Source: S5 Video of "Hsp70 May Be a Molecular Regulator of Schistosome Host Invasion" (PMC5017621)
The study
The authors add chemicals that act on Hsp70, or on other targets, to live Schistosoma mansoni cercariae (the free-swimming, tailed larvae that infect humans through skin) and film their behaviour.

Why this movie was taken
It tests MKT-077, a rhodacyanine dye described as an allosteric Hsp70 inhibitor that binds near the ATP/ADP pocket. Four labelled panels: filtered water (top left), MKT-077 at 50 µM (top right), 250 µM (bottom left) and 500 µM (bottom right). Black title cards give the time. Clips are from about 2, 10 and 20 min, 1, 2, 3, 4 and 22 h after treatment, so the film is not continuous. 10× view focused on the well bottom; larvae higher in the water may be out of focus or unseen. Wells typically held about 1,000 cercariae in 1 mL. No fluorescent marker is used; the orange tint is probably the dye (not stated). No scale bar is given.

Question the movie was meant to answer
Does MKT-077 alter the swimming, position, form or survival of cercariae, and does this depend on dose and time?

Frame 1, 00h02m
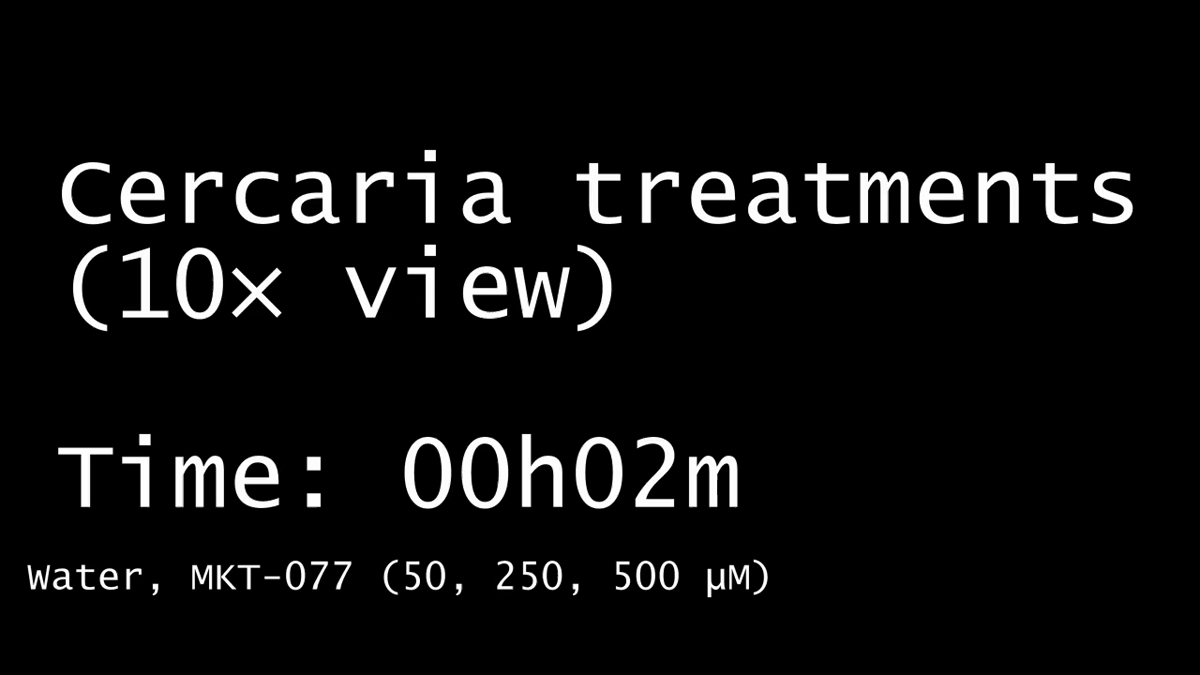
Schistosoma mansoni cercariae are non-feeding larvae built to find and enter skin within about a day, living on stored glycogen. Each has a head (body) with an oral sucker, a ventral sucker and penetration glands, joined to a muscular tail that ends in a fork. The tail's striated-like muscle beats to drive swimming; in still water, cercariae typically alternate bursts of swimming up with passive sinking, so many are off the well bottom at any moment. A glycocalyx-covered tegument shields them from fresh water, and host skin lipids normally trigger the switch to crawling, gland emptying and tail loss.

Hsp70 is a chaperone that uses ATP binding and hydrolysis to hold and release client proteins. MKT-077 is expected to disturb that cycle by binding near the nucleotide pocket, so the experiment asks whether larvae then change how they swim, settle, keep their form or survive. MKT-077 is also a cationic dye that accumulates in mitochondria in other cells, so energy failure could mimic or add to an Hsp70 effect.

This frame is only the card for 2 min, naming water and 50, 250 and 500 µM; no larva is visible, so their state is still unknown.

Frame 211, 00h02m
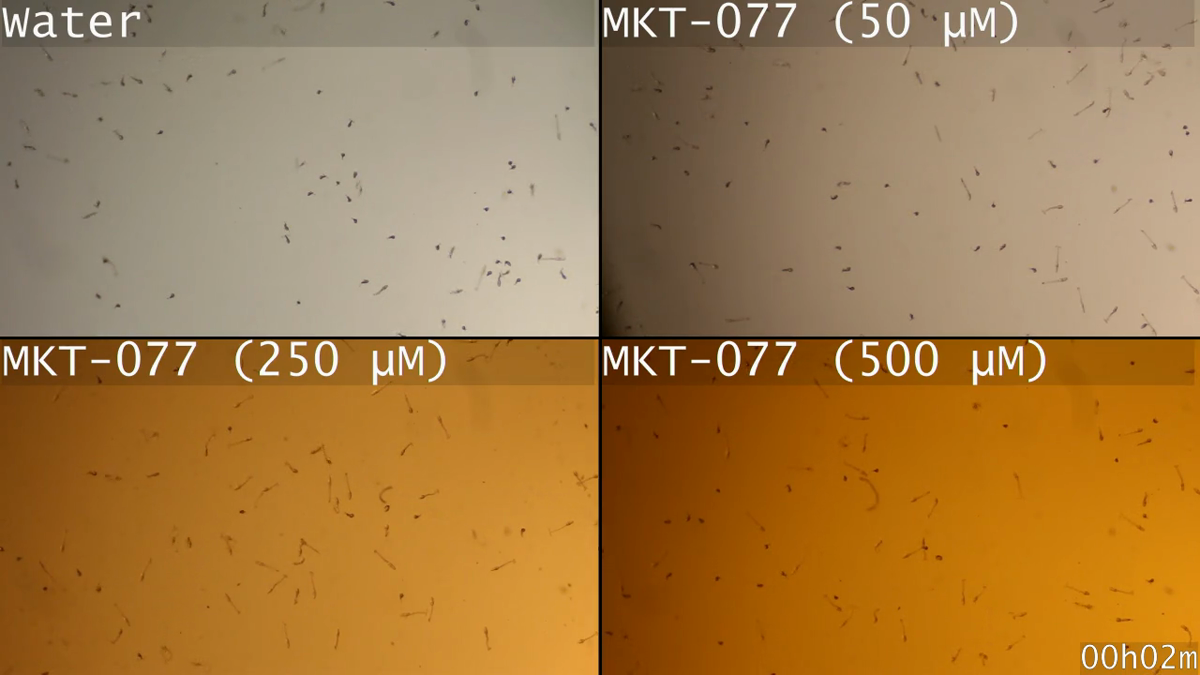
Larvae remain whole and tailed in all four wells 2 min after treatment, but those in the two higher doses already hold themselves differently. In water, many appear as compact, dark bodies with little tail in focus, which fits *S. mansoni* resting or sinking head-down with the tail raised, seen end-on. At 250 µM, and less uniformly at 500 µM, more lie full-length along the bottom, heads and tails both in focus. The 50 µM well is mixed.

Water larvae are also the livelier ones: over this brief stretch nearly half of them leave their spot or turn, against about a fifth in each treated well. Some treated larvae do change place and a faint one comes into view at 500 µM, so movement has not stopped there.

Lying flat and staying put may mean the tail muscle is losing control. Loss of Hsp70 clients would probably take longer, so a quicker effect on mitochondria, nerve or muscle, or simple irritation, is plausible. Uneven settling could also contribute; there is no pre-treatment view.

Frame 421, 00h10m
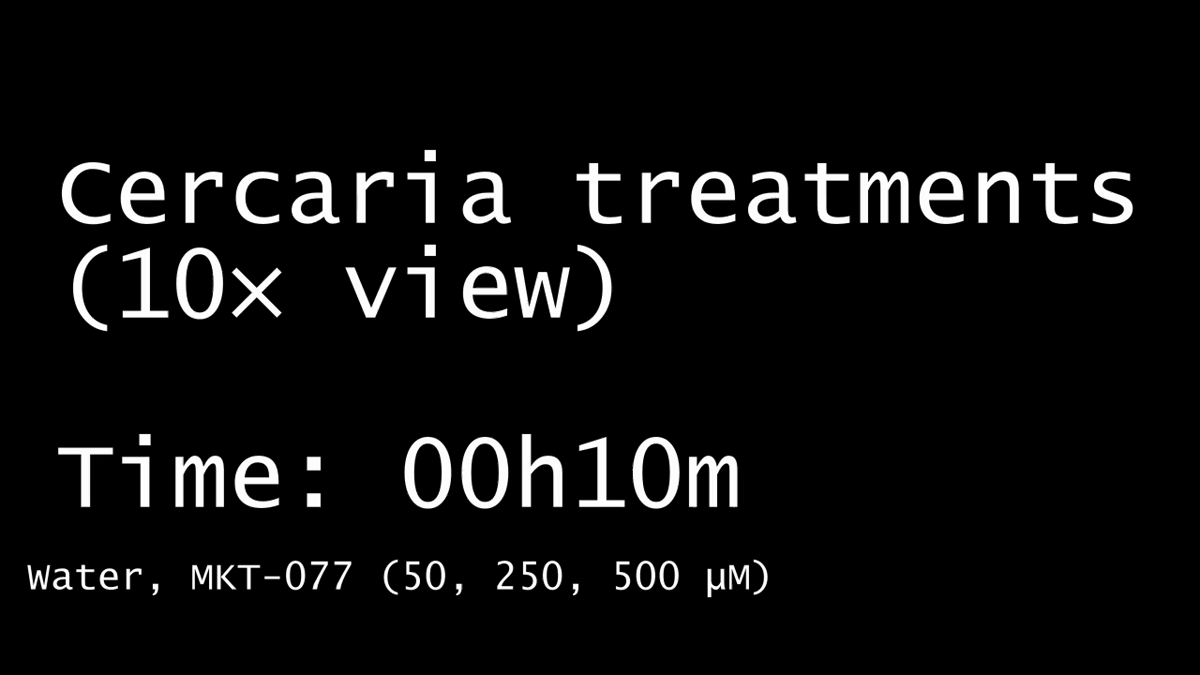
The water larvae keep taking off and settling during the rest of the 2 min clip. Near one edge of that well, a cluster of compact bodies breaks up and is replaced by others, some blurred as they pass above the focal plane. Only about one in seven keeps its place from start to end, which fits the normal swim-and-sink cycle.

Treated larvae are not paralysed, but they turn over less: about a third keep their place at 50 µM and nearly half at 250 and 500 µM. At 500 µM some change place or angle while others nearby hold position; at 250 µM a few also shift, and at 50 µM a touching pair stays put as a neighbour leaves. Muscle or its energy supply may already be impaired, although resting larvae would look the same in so short a clip and wells may differ for other reasons.

The card now marks 10 min, so the intervening change was not filmed. If the drug is acting progressively, the next clip should show more flat, stationary larvae at the higher doses.

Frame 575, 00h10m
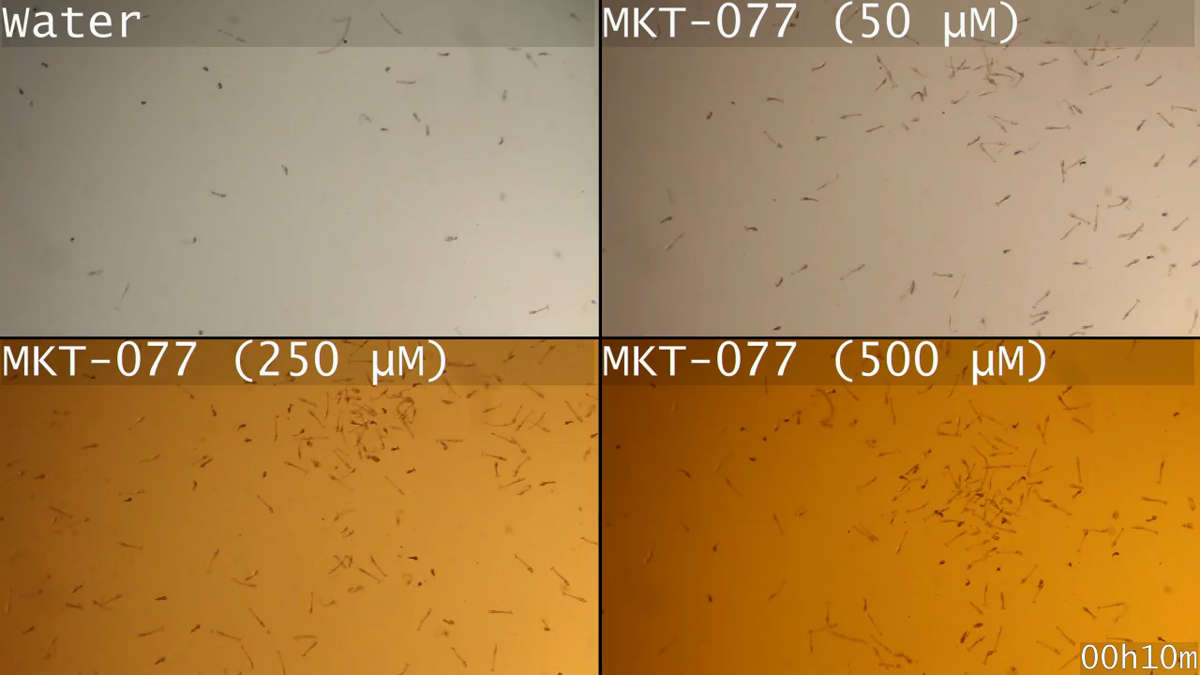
By 10 min larvae have come to rest on the bottom of all three MKT-077 wells in far greater numbers than in water, and many lie full-length with head, tail and often fork in focus. The water well shows only a few dozen, several compact and probably resting tail-up, plus faint blurs that are probably larvae higher up. The simplest reading is that treated larvae still sink but swim back up less, as expected if tail muscle, its nerves or its ATP supply is failing.

The 50 µM larvae, mixed at 2 min, now mostly lie flat too, so the lowest dose also seems active. Dense clusters at 250 and 500 µM could be weak swimmers gathered by water currents or larvae sticking together. Compact bodies persist at 500 µM, so posture does not track dose neatly.

Most tails remain attached, so there is no sign of widespread tail shedding. One view cannot show whether settled larvae still twitch, and unequal larval numbers or fields could contribute.

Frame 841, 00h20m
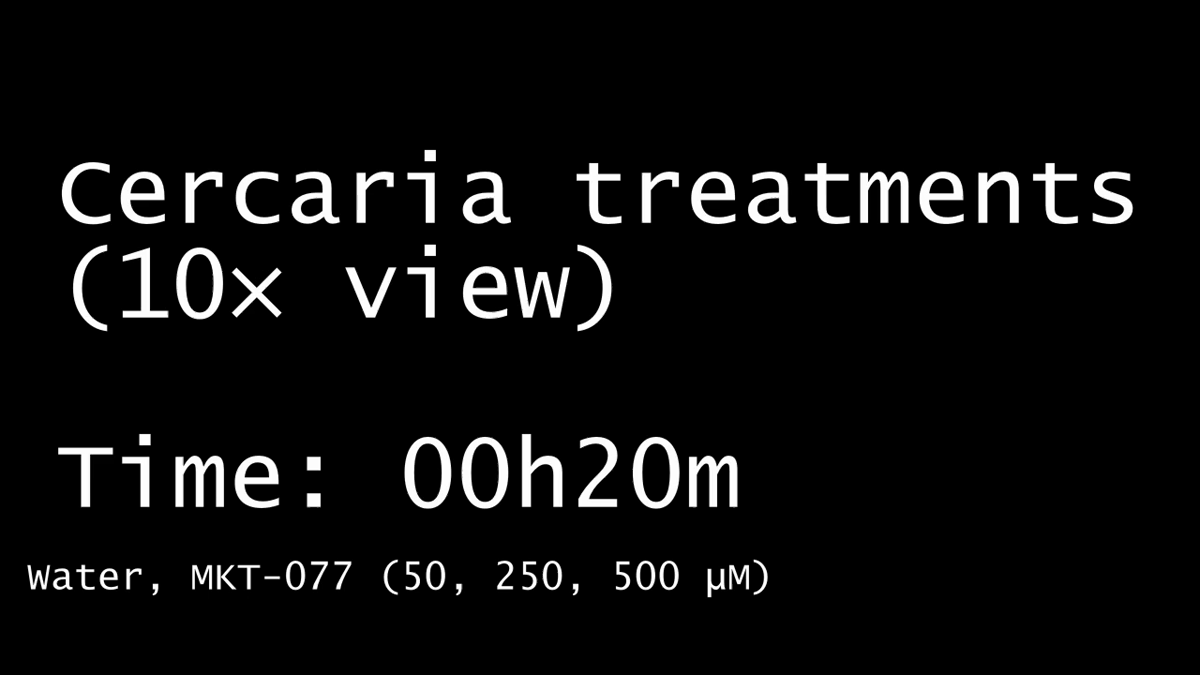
Treated larvae can still move at 10 min, but many no longer leave the bottom. At 250 µM a touching, bent pair keeps its place for the rest of the clip while neighbours around it leave, arrive or turn. At 500 µM several larvae hold position or only change angle, and the dense group persists with some internal rearrangement. At 50 µM one compact larva blurs and then leaves its spot beside a flat larva that does not shift, so some tails there can still beat.

This uneven loss fits tail muscle, its nerves or its ATP supply failing at different rates between individuals, rather than sudden paralysis. Hsp70 inhibition remains possible, but these frames cannot separate it from mitochondrial toxicity.

In water, one larva changes posture and others come and go, yet one lies flat and still throughout, so a flat posture alone does not show drug damage.

The card now marks 20 min; no larvae are visible yet.

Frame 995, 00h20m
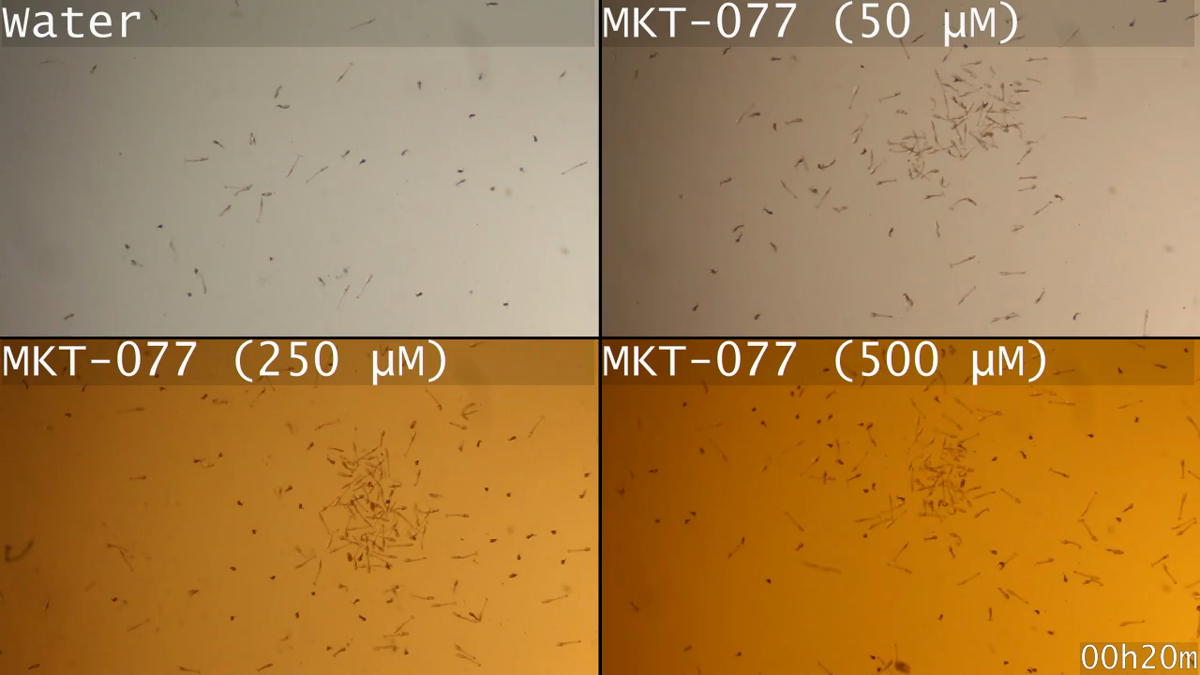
By 20 min larvae have piled up on the bottom of all three MKT-077 wells. The 50 µM well now has a dense heap of crossed, full-length larvae at least as large as those at 250 and 500 µM. Water larvae remain sparse and spread out, with only a loose central group.

Swimming cercariae should keep dispersing, so such heaps suggest that tail propulsion has become too weak to carry many of them back up. Gentle swirling when a plate is moved can sweep passive objects together, which probably helps form the heap; tangling or sticking could hold it. The absence of an obvious dose order suggests that 50 µM already impairs swimming, although unequal larval numbers could blur the comparison.

Compact bodies, possibly still resting tail-up, persist around the heaps at 250 and 500 µM, so the impairment remains uneven. Many tails are visibly attached, and bodies show no obvious breakdown at this magnification. Piling up therefore indicates lost swimming, not death, and does not separate Hsp70 inhibition from mitochondrial toxicity.

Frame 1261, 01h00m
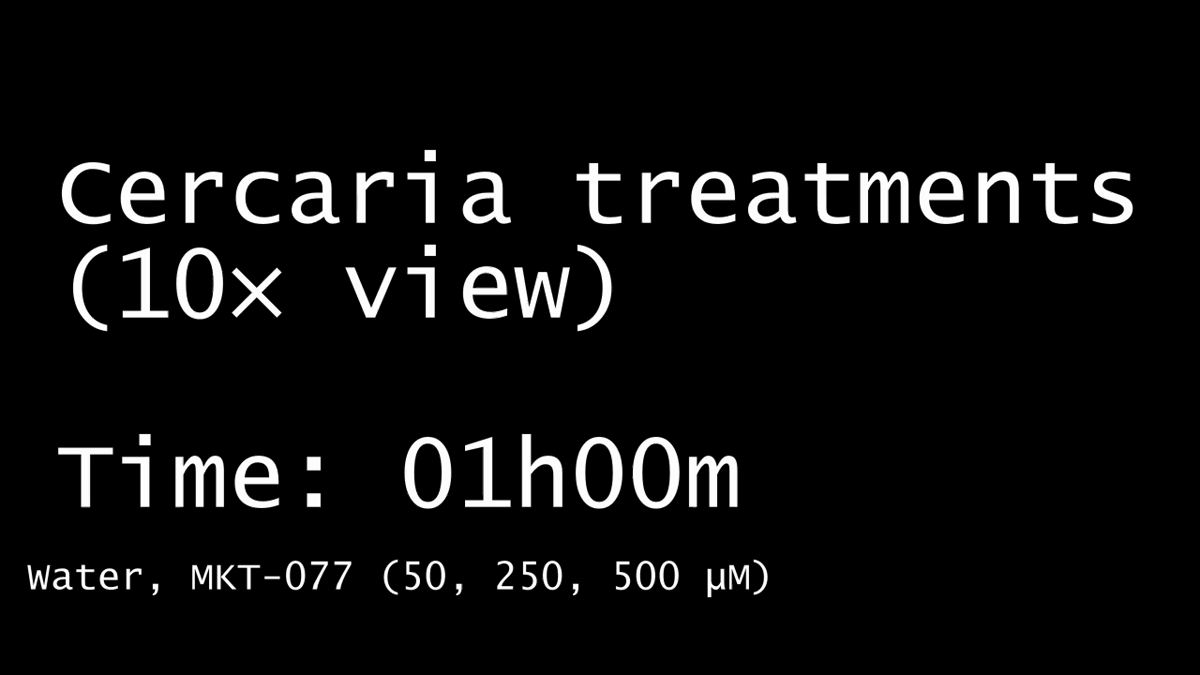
MKT-077 has not abolished movement by 20 min, even at the lowest dose. Around the 50 µM heap, several larvae bend, turn and change places, and one briefly folds into a V, so muscle and nerve still work in at least some of them. The heap stays put, its edges shifting slightly. My earlier reading of piling up as lost swimming was therefore too strong: some larvae near the heap can still move, though perhaps too weakly to leave the bottom for long.

Still, about six in ten larvae keep their place through the clip at every dose, against about three in ten in water. Flat larvae at 250 and 500 µM hardly move, while most movers are compact. The gap shows no dose order, and in another film of this study a solvent-only well at 20 min held about as many larvae in place, so well-to-well variation could account for much of it. Water larvae here also include stationary flat individuals.

The card marks 1 h. Progressive energy failure or loss of Hsp70 function would predict fewer moving larvae next; recovery would predict dispersing heaps.

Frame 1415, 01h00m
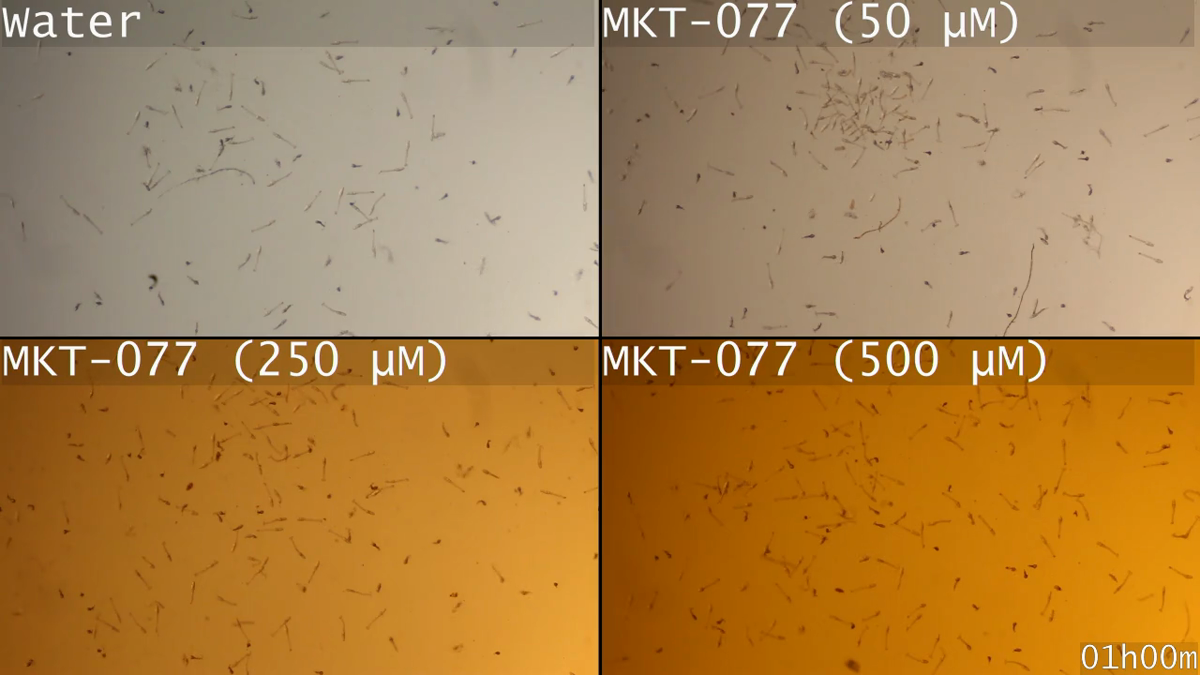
By 1 h many water larvae have also settled on the bottom, several lying full-length, so the gap between control and treated wells has narrowed. Cercariae rest more as they age and when left undisturbed, which probably explains this. It weakens my earlier use of bottom numbers as a sign of failing propulsion.

The 50 µM larvae still form a dense heap of crossed bodies, whereas those at 250 and 500 µM are now spread more widely, with only looser groups. I suggested that dispersal would mean recovery, but that reading is unsafe: moving the plate between clips could redistribute weak or motionless larvae just as well.

Some 250 µM larvae are short and curved, possibly from sustained muscle contraction or a bend caught mid-movement. Most clearly resolved treated larvae keep their tails and show no obvious breakdown. Whether they still beat must come from the rest of this clip, so neither death nor a dose order can be read here.

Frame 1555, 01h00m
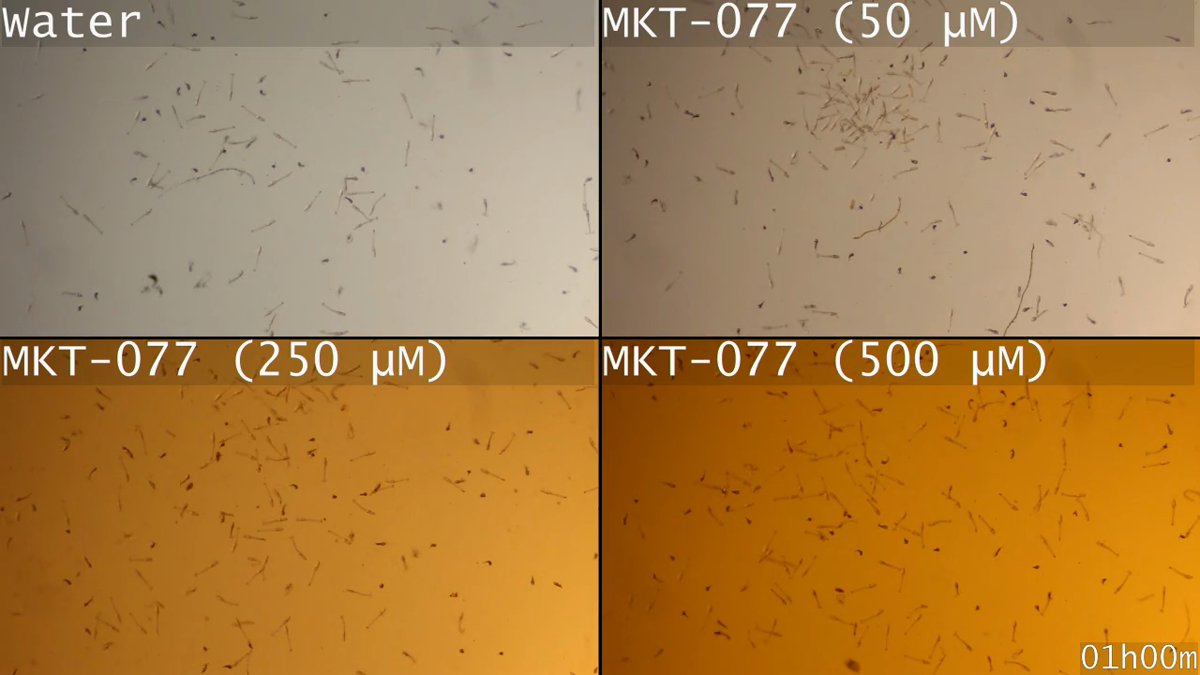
Even at 500 µM, MKT-077 has not stopped larval movement by 1 h; each well now holds a mixture of movers and stayers. At 250 µM several dark, short or bent larvae turn or change places, while many full-length neighbours keep the same position and angle. At 500 µM some compact larvae also relocate among stationary flat ones. The 50 µM heap holds together as larvae around it come and go, so its members may be weak, tangled or simply resting.

Water larvae show a similar split: some flat individuals stay put while others swim through as blurs, settle or leave, and a small central group rearranges. Flat posture therefore goes with stillness in the control too, which weakens my earlier reading of it as failing tail control.

Tail muscle and its energy supply still work in at least some treated larvae, arguing against complete mitochondrial collapse across the population. A mild dose order is nevertheless present: over this stretch about half the water larvae keep their place, two thirds at 50 and 250 µM, and about three quarters at 500 µM. Partial energy loss or slow Hsp70 effects remain possible.

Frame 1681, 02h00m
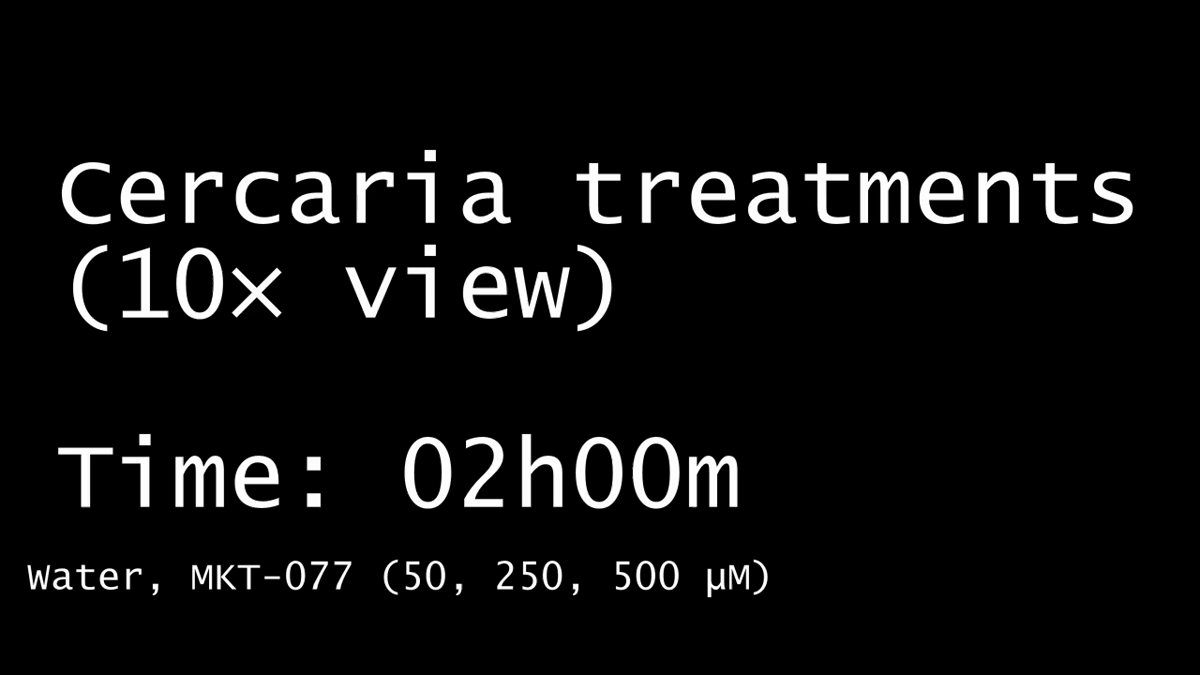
The difference at 1 h lies in how many larvae move, rather than whether any can. In one stretch of the water well, larvae repeatedly turn, blur upward and are replaced, whereas a neighbouring 250 µM group of flat and compact larvae keeps almost the same arrangement for the rest of the clip, with only small shifts and an occasional arrival. At 500 µM a loose cluster largely holds too, although some members blur or change angle. At 50 µM a touching dark pair turns and moves apart while a flat larva nearby stays put, and the heap persists.

Across whole wells the contrast is smaller than in these patches: about half the water larvae and slightly over half at 50 and 250 µM keep their place from start to end, against about two thirds at 500 µM. Only the top dose is thus clearly stiller. Partial loss of tail-muscle ATP or nerve drive would fit, as would slower Hsp70 effects; neither can be singled out.

The card marks 2 h and shows no larvae. Progressive damage would predict still fewer movers next, while ordinary resting should let stationary larvae resume swimming.

